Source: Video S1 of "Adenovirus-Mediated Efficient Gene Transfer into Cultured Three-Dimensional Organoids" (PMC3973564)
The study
The authors grow three-dimensional "mini-gut" organoids in Matrigel from small-intestinal crypts (jejunum and ileum) of young CD1 mice, expose them to recombinant adenoviruses, and test whether these viruses can be used to deliver genes into the organoids.

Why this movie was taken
It follows one live organoid exposed to Ad-GFP, an adenovirus carrying the gene for green fluorescent protein. Green reports GFP made from the viral gene; it does not mark a particular cell type. Single panel, fluorescence only, with no bright-field view. Imaging began 24 h after infection and lasted 24 h; up to 10 organoids were imaged in the same session and one is shown. The caption gives the interval as "301min", probably a misprint for 30 min, which would fit the roughly 45 distinct frames. No clock or scale bar is visible in the frames supplied. The infection method (virus mixed into Matrigel, or incubated with organoids before seeding) and the virus dose are not stated for this movie.

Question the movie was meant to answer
Is there GFP signal in the organoid, where is it, and do the signal and the organoid's shape change over the recording?

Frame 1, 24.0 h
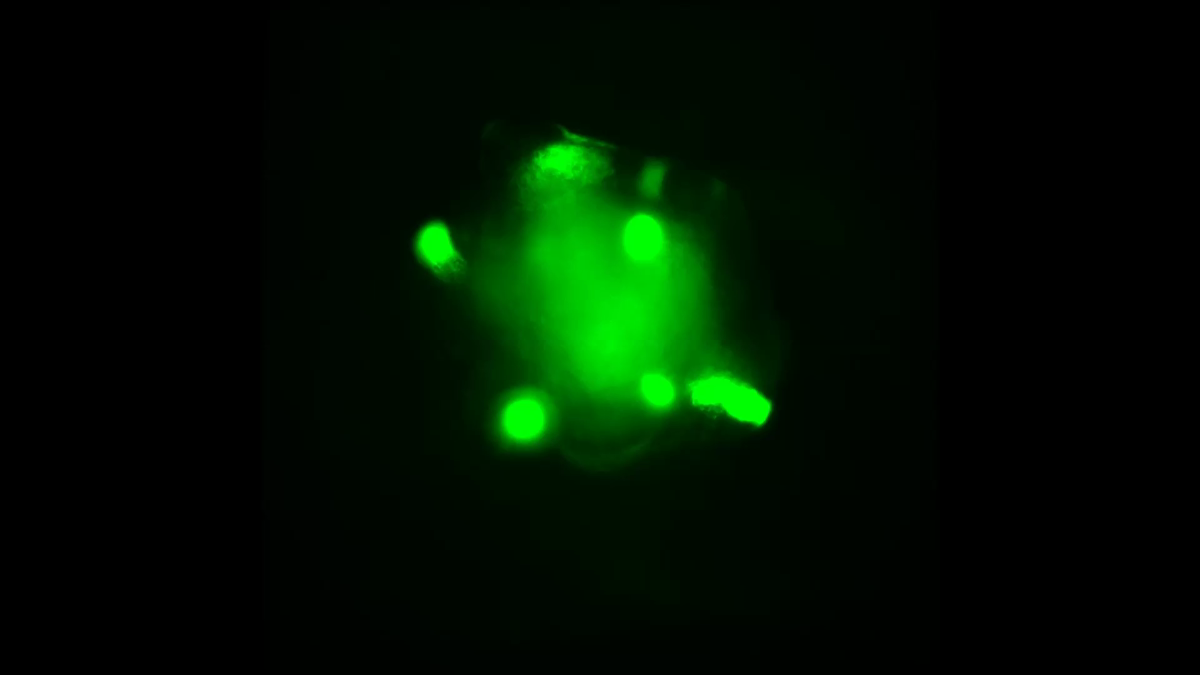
The organoid is a closed sheet of small-intestinal epithelium grown from a crypt. In such mini-guts, basal surfaces normally face the Matrigel and apical brush borders face a sealed lumen. Stem cells beside Paneth cells in crypt-like regions supply absorptive and secretory cells, and worn-out cells are shed into the lumen. Ad-GFP tests whether a virus can deliver a gene into this sheet. In other epithelia adenovirus enters mainly through CAR and integrins, which are largely basolateral, and its genome stays mostly episomal. GFP should therefore mark cells that were infected and are expressing the gene, whatever their type.

At 24 h expression is already strong but mosaic. Around half a dozen strongly GFP-positive cells or small clusters lie mostly near the rim, while the rest of the wall is almost dark. A faint arc hints at the organoid's edge. One elongated body at the rim probably represents one or two columnar cells seen side-on; round ones may be cells viewed end-on or already rounding up. The granular patch could be a damaged cell or one seen face-on. The diffuse central glow probably comes from luminal debris, including autofluorescence, or from out-of-focus cells. The brightest cells are saturated, so their GFP levels cannot be ranked.

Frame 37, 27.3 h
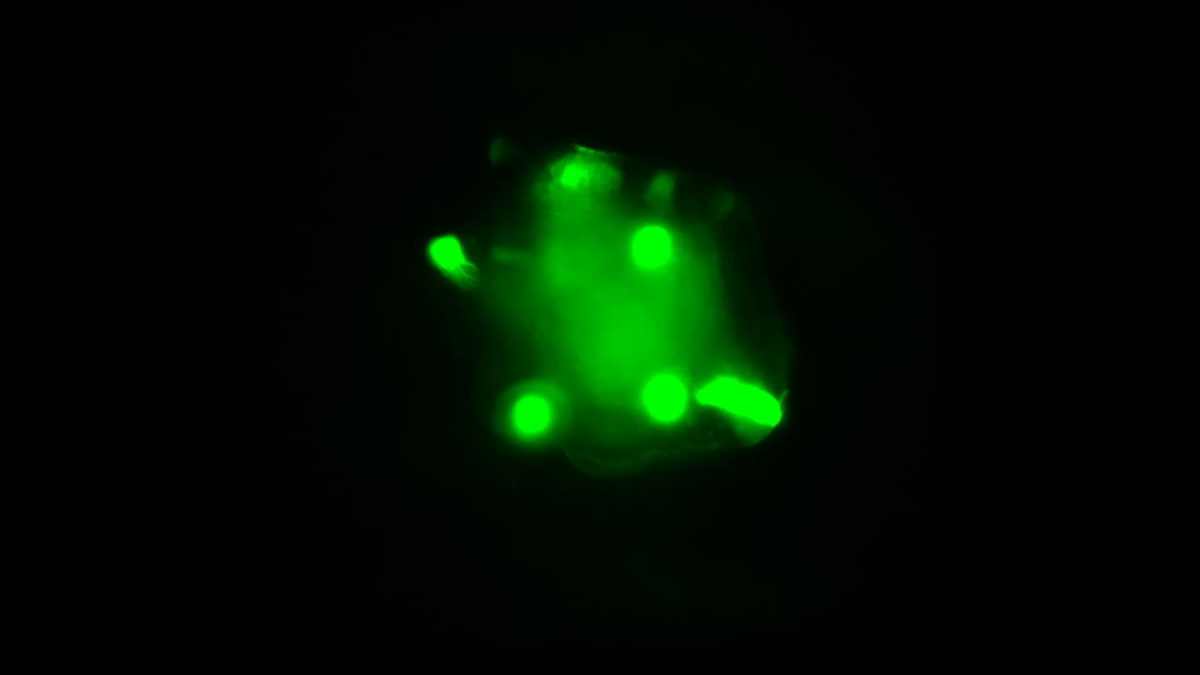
The infected set stays largely the same, while a few weakly expressing cells become easier to see. The strong GFP cells keep their places around the epithelium, apart from a slight common shift. A dim cell near the upper rim and a narrow bar inside the left rim emerge gradually, and a paler area appears beside the elongated lower-right body. These are probably cells infected at the start that carry fewer viral genomes or express later, since GFP takes hours to accumulate and mature; a small focus change could also reveal them. Nothing here requires the virus to spread between cells.

The round cell beside the elongated body grows broader, with some fluctuation. It may be swelling, rounding up or accumulating GFP, but saturation and defocus can also enlarge its outline. The elongated body's frayed inner end varies without clear progression. The central glow fades modestly, probably through bleaching, focus or luminal change. The faint wall remains continuous where visible, with no clear shedding or collapse.

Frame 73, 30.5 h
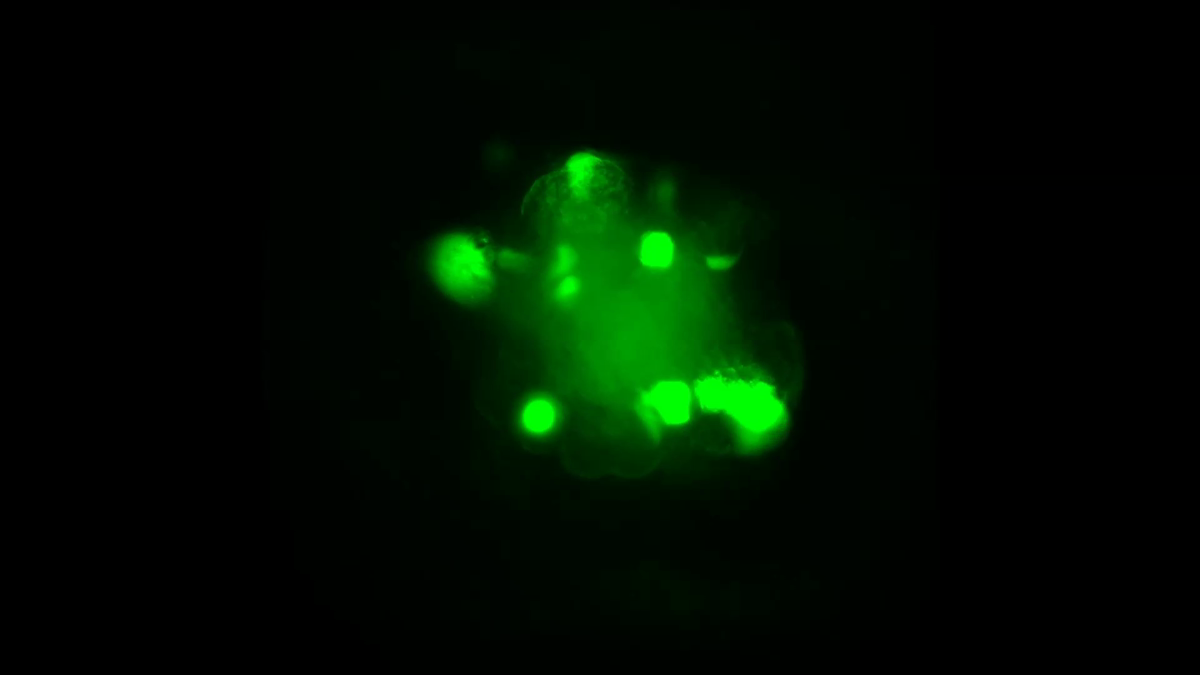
The epithelium keeps much the same pattern of infected cells, and the sudden change between 29.5 and 30.0 h is most likely a change of focal depth, not a burst of biology. Cells all round the organoid change sharpness within one interval while barely moving sideways, too fast and too coordinated for new GFP synthesis or viral spread. The pair of cells inside the left wall, the cup-shaped signal near the right rim and the paler cell beside the lower central one were therefore probably already expressing, at another depth.

Two round cells now show flatter sides, as expected of epithelial cells packed against neighbours and seen end-on. Defocus explains only part of the lower central cell's earlier broadening: it shrinks by about a third once sharp, yet its bright area is still well above that at 24.0 h, so GFP accumulation or a wider part of the cell probably contributes. The compact left-rim cell is replaced by a broad granular body with crisp dark pits on its inner side. Blur alone would not give such pits, so this is probably another depth of that cell or a neighbour, although sudden swelling cannot be excluded.

The upper granular patch resolves into a thin-walled dome with one bright cell at its tip. Other curved wall outlines also show lobes, perhaps crypt-like buds, but their growth over this interval cannot be judged.

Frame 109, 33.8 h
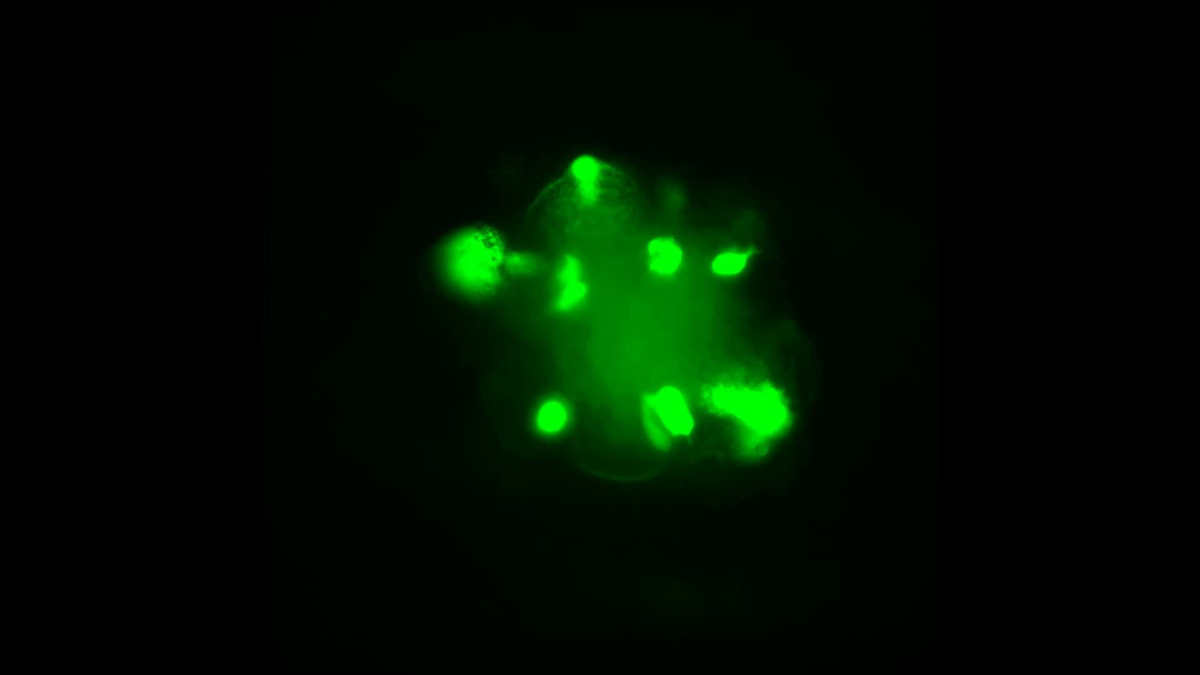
Individual infected cells now change shape, each in its own way, within a sheet that otherwise holds its form, and several grow brighter. Because they change gradually over about three hours, with the round lower-left cell nearly steady, a single focus step cannot explain it, though slow tilting of the epithelium could contribute. The cup-shaped signal near the right rim fills into an oval body with a thin outward tail. The lower central cell goes from blocky to slanted and oblong, with a short point toward the outer wall, and its paler partner becomes distinct beside it.

A cell body set inward on a thin outer, presumably basal, process would fit apical displacement; dividing cells in other intestinal organoids do this while tethered basally (PMC5702049), and shedding cells may too. No cell divides or detaches here, so ordinary columnar cells turning side-on remain possible.

The upper central cell gains a small notch, perhaps a vacuole or a neighbour's imprint. The left inner pair, the cell at the tip of the upper dome and the granular left-rim body brighten, and the faint bar beside that body starts to. This is consistent with GFP accumulation or better focus. No clearly new infected cell appears.

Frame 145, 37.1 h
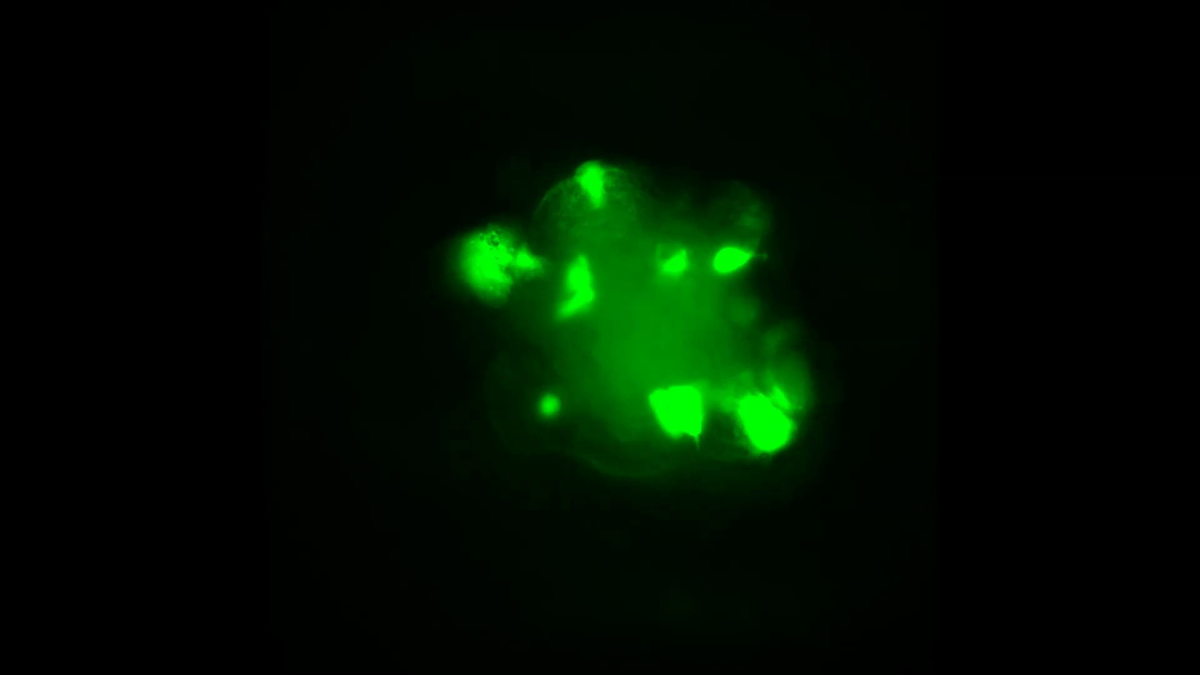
The infected cells now diverge: some lose GFP signal while others keep or gain it, within an epithelium that still holds together. The lower-left round cell holds until about 35 h, then shrinks and dims over roughly an hour. The upper central cell empties more gradually, its notch widening until a bright wedge remains inside a faint angular outline. GFP is usually stable for many hours, so promoter shut-off alone cannot explain this; leakage from a dying cell or movement out of focus could. The persisting outline makes a small vacuole less likely, though overlapping cells sliding apart remain possible.

The lower central cell's paler partner brightens until the two merge in saturation, through GFP accumulation or overlap. The lower-right body loses its frayed inner part and becomes compact, perhaps by rounding or rotation; no detachment is visible. The right oval cell still has a thin outward process, supporting basal anchorage. Faint lobes along the right side become clearer, from weak expression or changed depth, so bud growth remains unproven.

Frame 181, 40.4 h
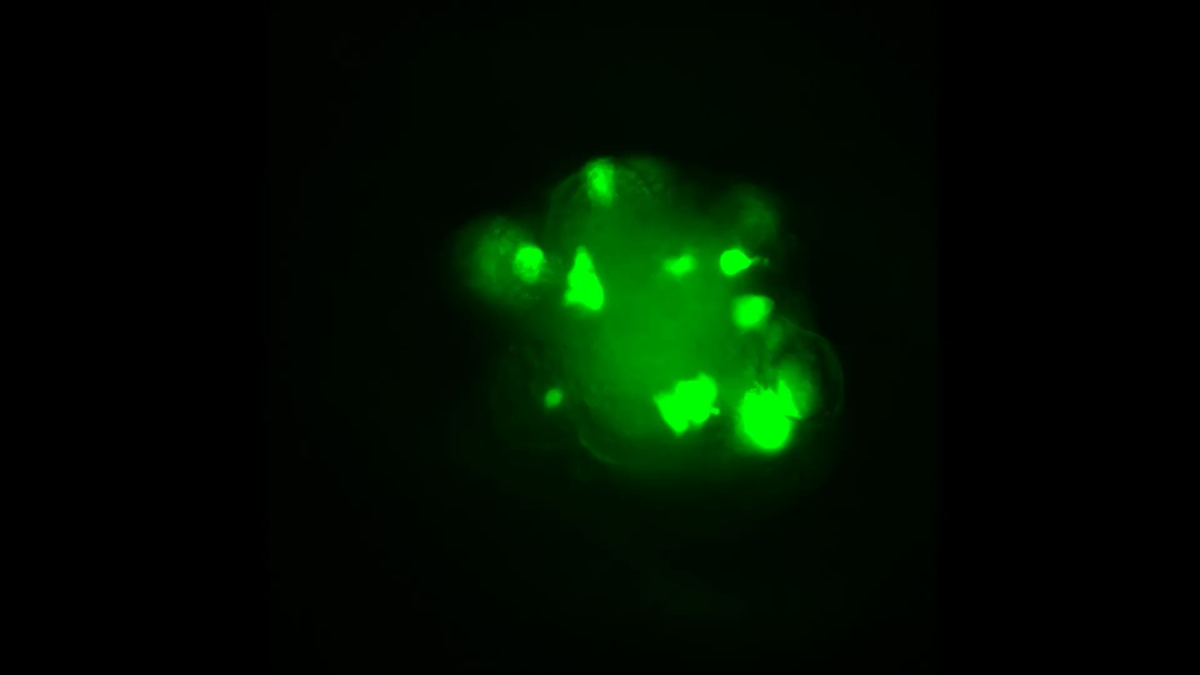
The infected population keeps diverging, with one group losing GFP while another becomes strongly visible. The granular body at the left rim loses about a third of its measurable signal between 37.6 and 39.3 h, then holds roughly level. Because its fine texture stays sharp through the first part of the loss, defocus alone is unlikely; GFP leaking from a damaged, permeable cell would fit, and its extra paleness at 40.4 h is mostly blur. Its tapered neighbour, only a faint bar at the start, has gained signal steadily and is now a bright, rounded body, perhaps contracting or turning end-on. So slow a rise suggests GFP accumulation. The left inner pair also becomes strongly saturated.

Below the right oval cell, a hazy spot rises over about two hours into a bright, flat-sided cell. Its steady climb, continuing across frames of differing sharpness, favours late expression from the original infection or slow movement into view over a focus step, and does not require viral spread.

The lower central cells become lobed and ragged, suggesting several cells rearranging or one blebbing. The lower-right body's inner edge is frayed again, so its earlier compaction was probably rotation or focus, not lasting rounding. A thin-walled lobe shows beyond it, but intermittent visibility leaves bud growth unproven.

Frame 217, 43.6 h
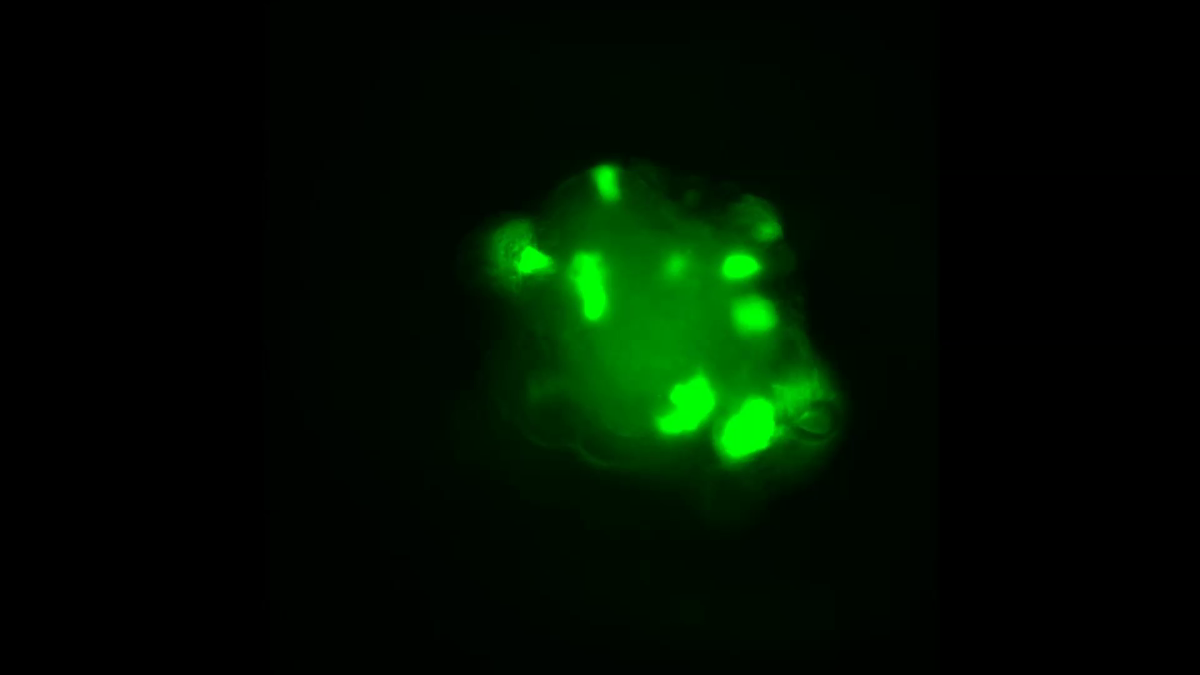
The epithelium now appears to remodel locally at its lower right, while several infected cells keep strong GFP. At 40.9 h a dark-centred ring appears at the lower end of the thin-walled lobe's outer arc; by 42.0–42.6 h it has widened to somewhat more than one cell across, while the rest of the arc disappears and the nearby margin flattens. This is probably a small fluid-filled blister or a fold of the lobe's wall, perhaps formed as the lobe itself empties, though tilting could contribute. The adjoining bright body becomes a slanted oval, and a dimmer neighbour brightens until they merge, through late expression or overlap.

The lower-left remnant fades out over about 2.5 h and the upper central wedge weakens, consistent with continuing GFP loss or movement out of focus. A small cell near the upper-right rim brightens gradually. The left inner pair broadens into one large, saturated body by 41.5 h and is narrow again by 43.6 h, so overlap or turning is likelier than growth.

The lower central group keeps a stable two-part shape, favouring adjoining cells over blebbing. The tapered left-rim cell regains its inward point by 40.9 h, so its earlier rounding was probably blur or orientation, not contraction; its granular neighbour keeps a nearly steady signal until about 42 h, then weakens modestly.

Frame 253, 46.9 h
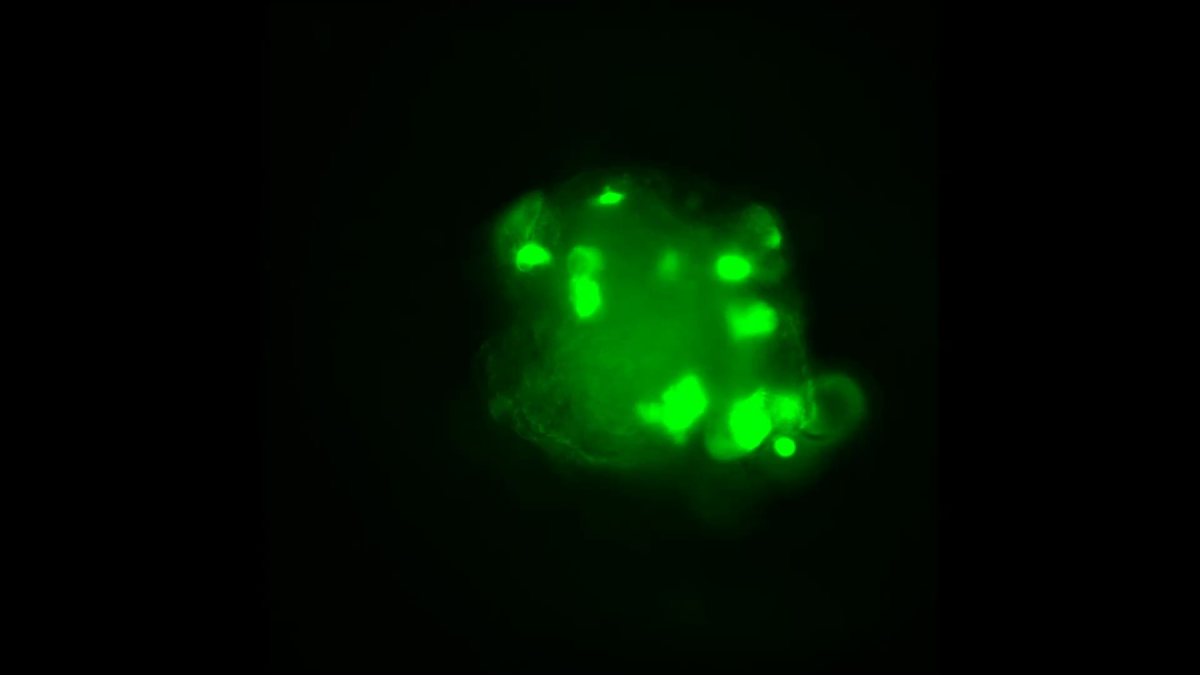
Infected cells at the rim now break up, the clearest sign so far of cell death or extrusion. The large lower-right cell pushes out a GFP-filled process over about an hour; by 45.3 h it has narrowed to a neck, and by 46.4 h a smooth, round body smaller than its neighbours lies free. This is probably a pinched-off fragment or a shrunken, expelled cell; such unequal sizes argue against division. The columnar upper-rim cell holds until 44.7 h, rounds up beside a tiny fragment at 45.3 h, then flattens to a sliver, as expected of dying cells.

Beside the fragment, a hollow, thin-walled blister swells out around the small ring. Its outer wall starts to bulge at 44.7 h and stops advancing by 46.4 h. About two hours is too fast for bud growth, so fluid swelling or a giant membrane bleb is likelier.

The left inner pair's upper member loses its saturation and shows a darker round centre from 44.7 h, while its partner stays bright, suggesting partial GFP loss or a vacuole in one cell. The lower-left margin becomes brighter and speckled, through debris, leaked GFP or changed depth. Viral toxicity, light damage and normal turnover cannot be separated here.

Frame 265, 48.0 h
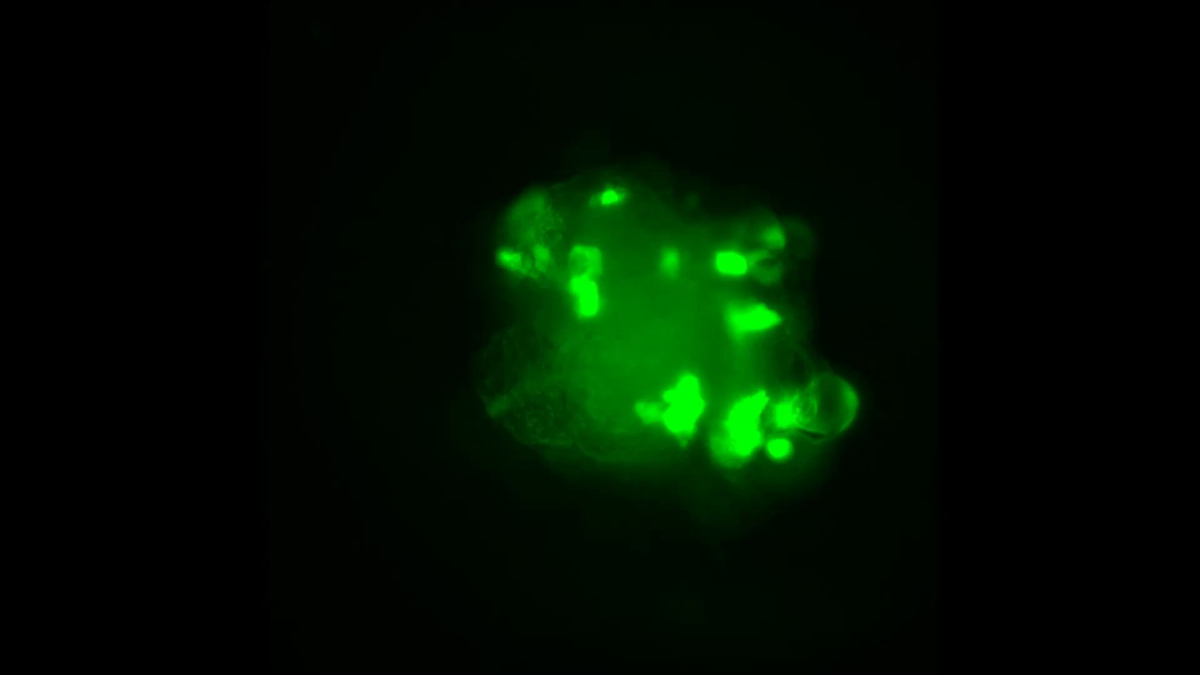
Death-like breakdown now spreads to the left rim. The tapered cell there, which had built up from a faint bar and stayed saturated since about 40 h, becomes lumpy with small blebs by 47.5 h, then gives way within half an hour to two dimmer, granular clumps beneath a speckled haze. The inner pair nearby stays sharp, so a focus step alone is unlikely. Apoptotic fragmentation or a ruptured membrane leaking GFP would fit, though no death marker confirms either.

The large lower-right cell becomes notched and ragged, while its round fragment stays beside it, probably held by Matrigel. The blister persists without bursting, suggesting that its thin wall is still sealed. A faint second outline bulges at the upper-right rim, perhaps another blister starting.

Other infected cells remain bright, and the late-brightening cell below the right oval one now tapers outward. The organoid therefore ends still mosaic for GFP, but not with the mosaic it began with: the lower-left cell is gone and the upper central one nearly so, while several bright cells were weak or unseen at 24.0 h. Its margin is locally damaged. Without an uninfected control, the virus cannot be blamed over imaging or turnover.

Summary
Ad-GFP delivers its gene into some cells of a closed intestinal epithelium, and those that express it accumulate GFP while unlabelled neighbours stay dark. At 24.0 h about half a dozen strongly positive cells or clusters already stood mostly near the rim. Few changed until about 29.5–30.0 h, when a probable focal shift revealed other cells and lobed wall outlines. From 30.5 to 37.1 h individual cells altered shape while the sheet held together. Their GFP then diverged: the lower-left round cell shrank and dimmed from about 35 h and the left granular body lost about a third of its signal at 37.6–39.3 h, while a tapered left-rim cell, faint at first, and a cell below the right oval one had become bright by 40.4 h. From about 45 h the margin was disrupted: the lower-right cell released a round fragment by 46.4 h, the upper-rim cell collapsed, a blister inflated, and the tapered left-rim cell broke into clumps by 48.0 h. This resembles cell death or extrusion, but no marker confirms it.

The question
The movie answers partly. GFP signal is clearly present at 24.0 h and still strong at 48.0 h, in a mosaic of cells mostly near the rim, but with changed membership. The diffuse central glow cannot be assigned to luminal cells. The pattern changes: comparing 30.5, 37.1 and 43.6 h shows some cells fading and others brightening, although focus, tilt and saturation prevent measuring expression or counting new infections. Shape changes locally, most clearly in the lower-right blister and fragments at 48.0 h. The visible footprint grows by about 15% from 30.0 h to the end, but the blister and brightening of faint margins contribute, so sustained organoid or bud growth is not shown; most of the wall is dark and no bright-field view exists. Without a mock-infected control, viral harm cannot be judged.

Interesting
First, some cells lose much of their GFP within one to two hours while others stay bright. GFP is usually long-lived, so membrane rupture or extrusion is plausible, but movement out of focus competes. Confidence is moderate for the left granular body, lower for the others. Confocal stacks with propidium iodide and a caspase-3 reporter would test this.

Second, a small ring appears at the lower right at 40.9 h, and a larger blister swells around it from 44.7 h, reaches full extent by 46.4 h and remains intact at 48.0 h. It could be a giant membrane bleb or a fluid-swollen epithelial pocket. I am confident it forms, but unsure what it is. Membrane and nuclear dyes would show whether cells line it; mock-infected organoids imaged with matched light, and infected ones imaged rarely, would separate virus from light damage.

Third, two cells become bright late: the one below the right oval cell emerges from about 36 h and is saturated by 38.7 h, and the tapered left-rim cell rises over about ten hours from 30.0 h. Delayed expression from the original infection is possible, but so is slow movement into focus; confidence is low for the first and moderate for the second. Volumetric imaging with a constitutive nuclear label, plus neutralising antibody added after infection, would separate these from later infection.

